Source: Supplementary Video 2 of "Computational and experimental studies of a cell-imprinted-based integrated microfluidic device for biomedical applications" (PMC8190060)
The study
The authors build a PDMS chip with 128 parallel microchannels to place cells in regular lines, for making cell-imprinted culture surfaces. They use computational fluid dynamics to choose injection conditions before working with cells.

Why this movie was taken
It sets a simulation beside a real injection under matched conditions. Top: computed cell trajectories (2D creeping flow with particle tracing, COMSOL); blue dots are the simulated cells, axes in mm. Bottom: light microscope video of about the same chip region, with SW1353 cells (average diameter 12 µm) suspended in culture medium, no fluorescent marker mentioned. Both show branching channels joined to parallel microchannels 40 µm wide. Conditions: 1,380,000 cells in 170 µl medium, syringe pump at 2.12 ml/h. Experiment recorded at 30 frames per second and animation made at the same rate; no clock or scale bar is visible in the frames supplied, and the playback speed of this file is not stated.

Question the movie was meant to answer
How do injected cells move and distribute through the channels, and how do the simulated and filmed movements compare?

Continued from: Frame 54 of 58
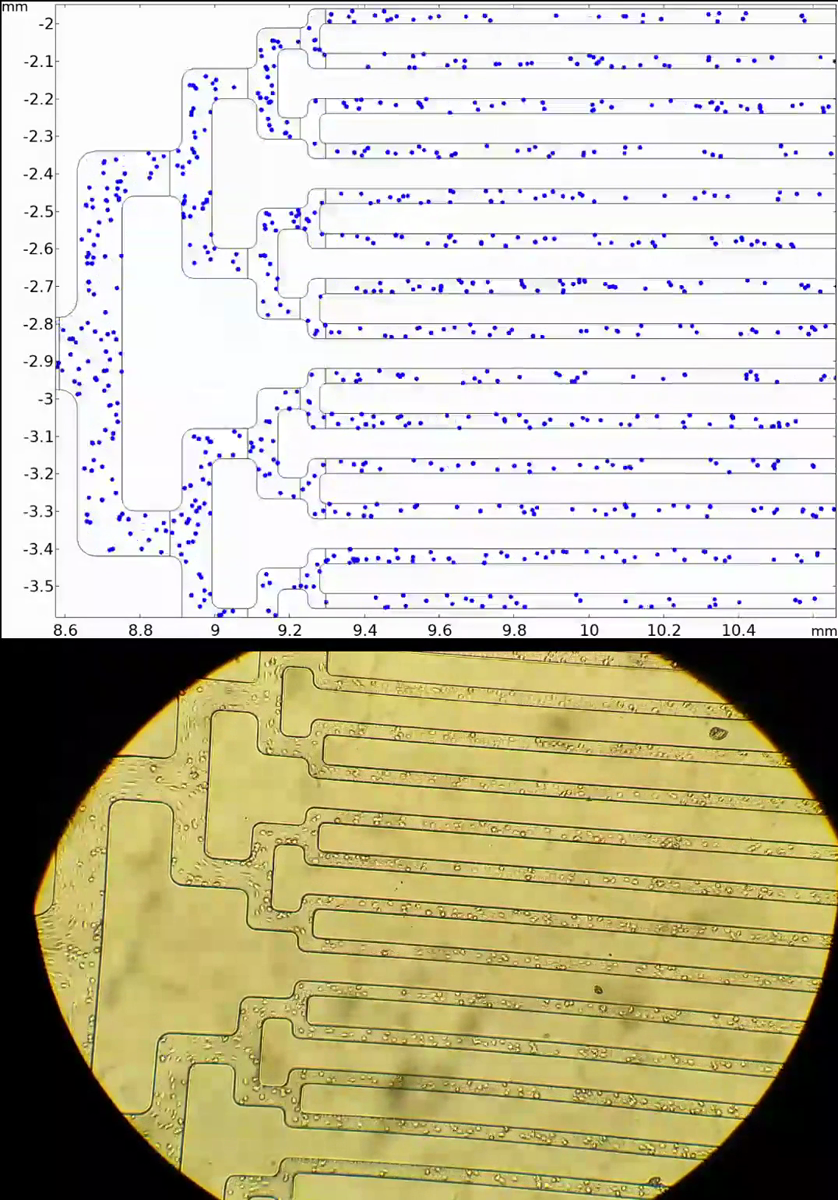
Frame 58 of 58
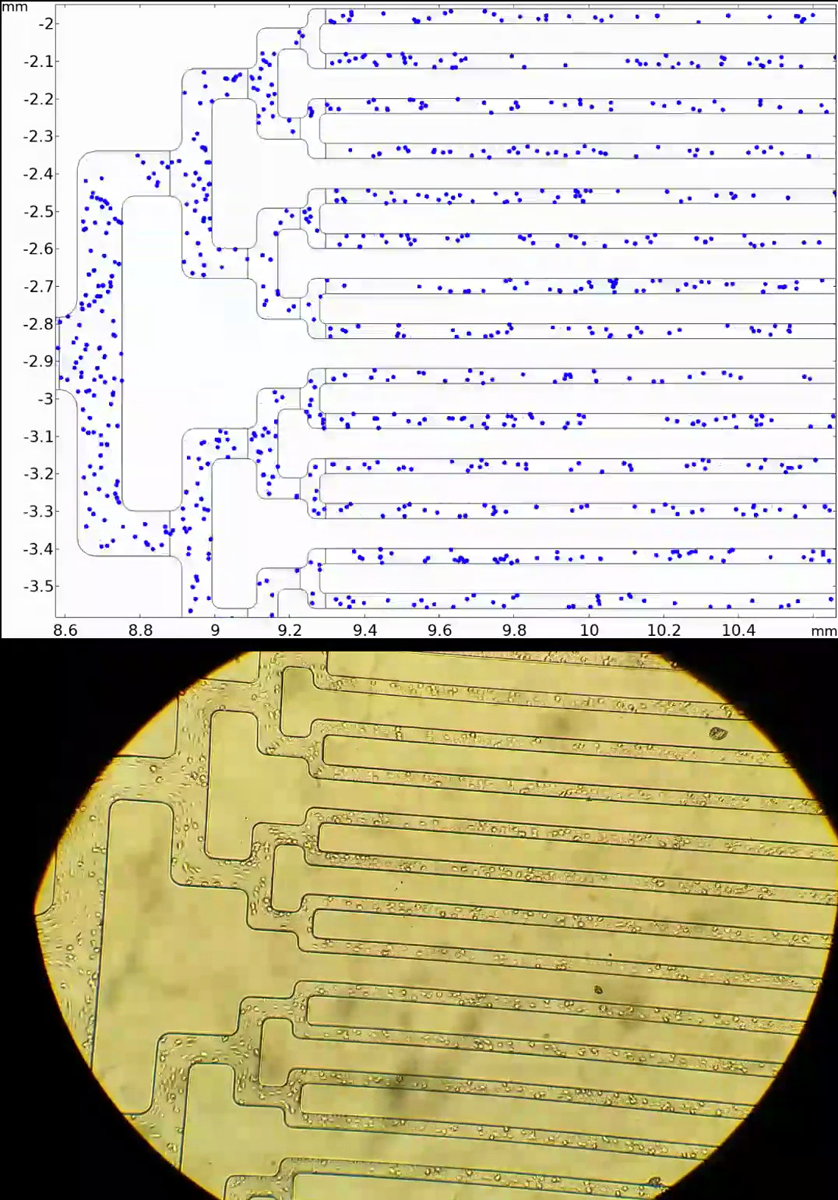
The chip stays in sustained perfusion to the end: medium carries rounded SW1353 cells through every filmed lane, cells in the wide branches still streak along the flow, and no lane closes or empties. The held cells are also unchanged. The group at the upper fork and the row along the middle-lane entrance are the same cells in the same places, and other round cells remain fixed along all the measured lanes, several times more in some lanes than in others. Retention is therefore widespread and uneven, not confined to one fork.

Simulated lanes also stay loaded as their counts shift, with every cell moving on. By the end, streamline-following accounts for the routes, the travelling speed and the broad distribution, but not the meniscus-led filling or the holding, which probably depend on wetting, cell size and surface contact. With flow continuing and the held cells still round, the movie shows delivery and early retention; firm attachment and spreading, which imprinting would need, are not shown.

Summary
SW1353 cells in suspension stay rounded and most are carried passively by the medium, so each fork sorts them by their position in the stream and by how the flow divides. Times are frame numbers, because the playback speed is unknown. Through frame 4 both panels are empty apart from a few fixed bodies. Real cells enter at frame 5, behind a front that is most likely an air–medium meniscus; simulated cells enter at about frame 7. The real fronts split at successive forks, stall at the lane mouths at about frames 16–19, then break into the lanes one after another. By frame 25 the lanes are filling unevenly, with cells packed behind many fronts. Most menisci have left the view by frame 35 and the last by about frame 40. Perfusion then continues to frame 58 with no lasting plug, over a large minority of cells that stay fixed where they were left, many of them soon after the fronts passed. Simulated cells enter without a visible front, reach every visible lane by about frame 20 and keep moving.

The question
Injected cells follow the branching network into every visible lane, singly or in small groups, in unequal numbers. The simulation matches these routes, the broad final loading and the travelling speed: about 110 µm per frame in the model and 100–150 in most filmed lanes. It differs in two ways. During filling, real cells crowd behind menisci that advance unequally, from about 30 to 200 µm per frame, whereas simulated cells lead at a nearly constant rate. Afterwards, many real cells are held on channel surfaces, in every measured lane and at the forks, while no simulated cell stays in place. Absolute speed stays uncertain without a clock; at 30 frames per second both would be near 3–4 mm/s. Individual paths were not matched, and evenness of loading was only roughly assessed.

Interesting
1. Cells pack behind advancing menisci (frame 25). Midstream cells probably overtake the front, so the first cells delivered may be crowded and exposed to an air interface. Moving such interfaces over attached epithelial cells is used elsewhere to study injury (PMC7712398); injury here is a guess. Compare pre-wetted with dry chips, using tracking and viability dyes.

2. Many rounded cells stay put while neighbours flow past, including at the upper fork (frames 20–58) and along one middle-lane entrance. About four in five sites held in frames 34–42 are still occupied in frames 50–58. I am confident they are held, but not whether the cause is the passing meniscus, settling or weak early adhesion. They are uneven between lanes, so they could seed uneven attachment. Test with pre-wetting, passivated or protein-coated walls, integrin blocking and focus through the channel depth.

3. The meniscus in the lowest visible lane crawls at about 30 µm per frame, then accelerates to about 100 (frames 21–39) as it leaves a stretch that looked darker even when empty. A local difference in wetting or channel height is a guess that fits better than a cell plug. Measure channel depth and contact angle along the lanes, and inject cell-free medium.

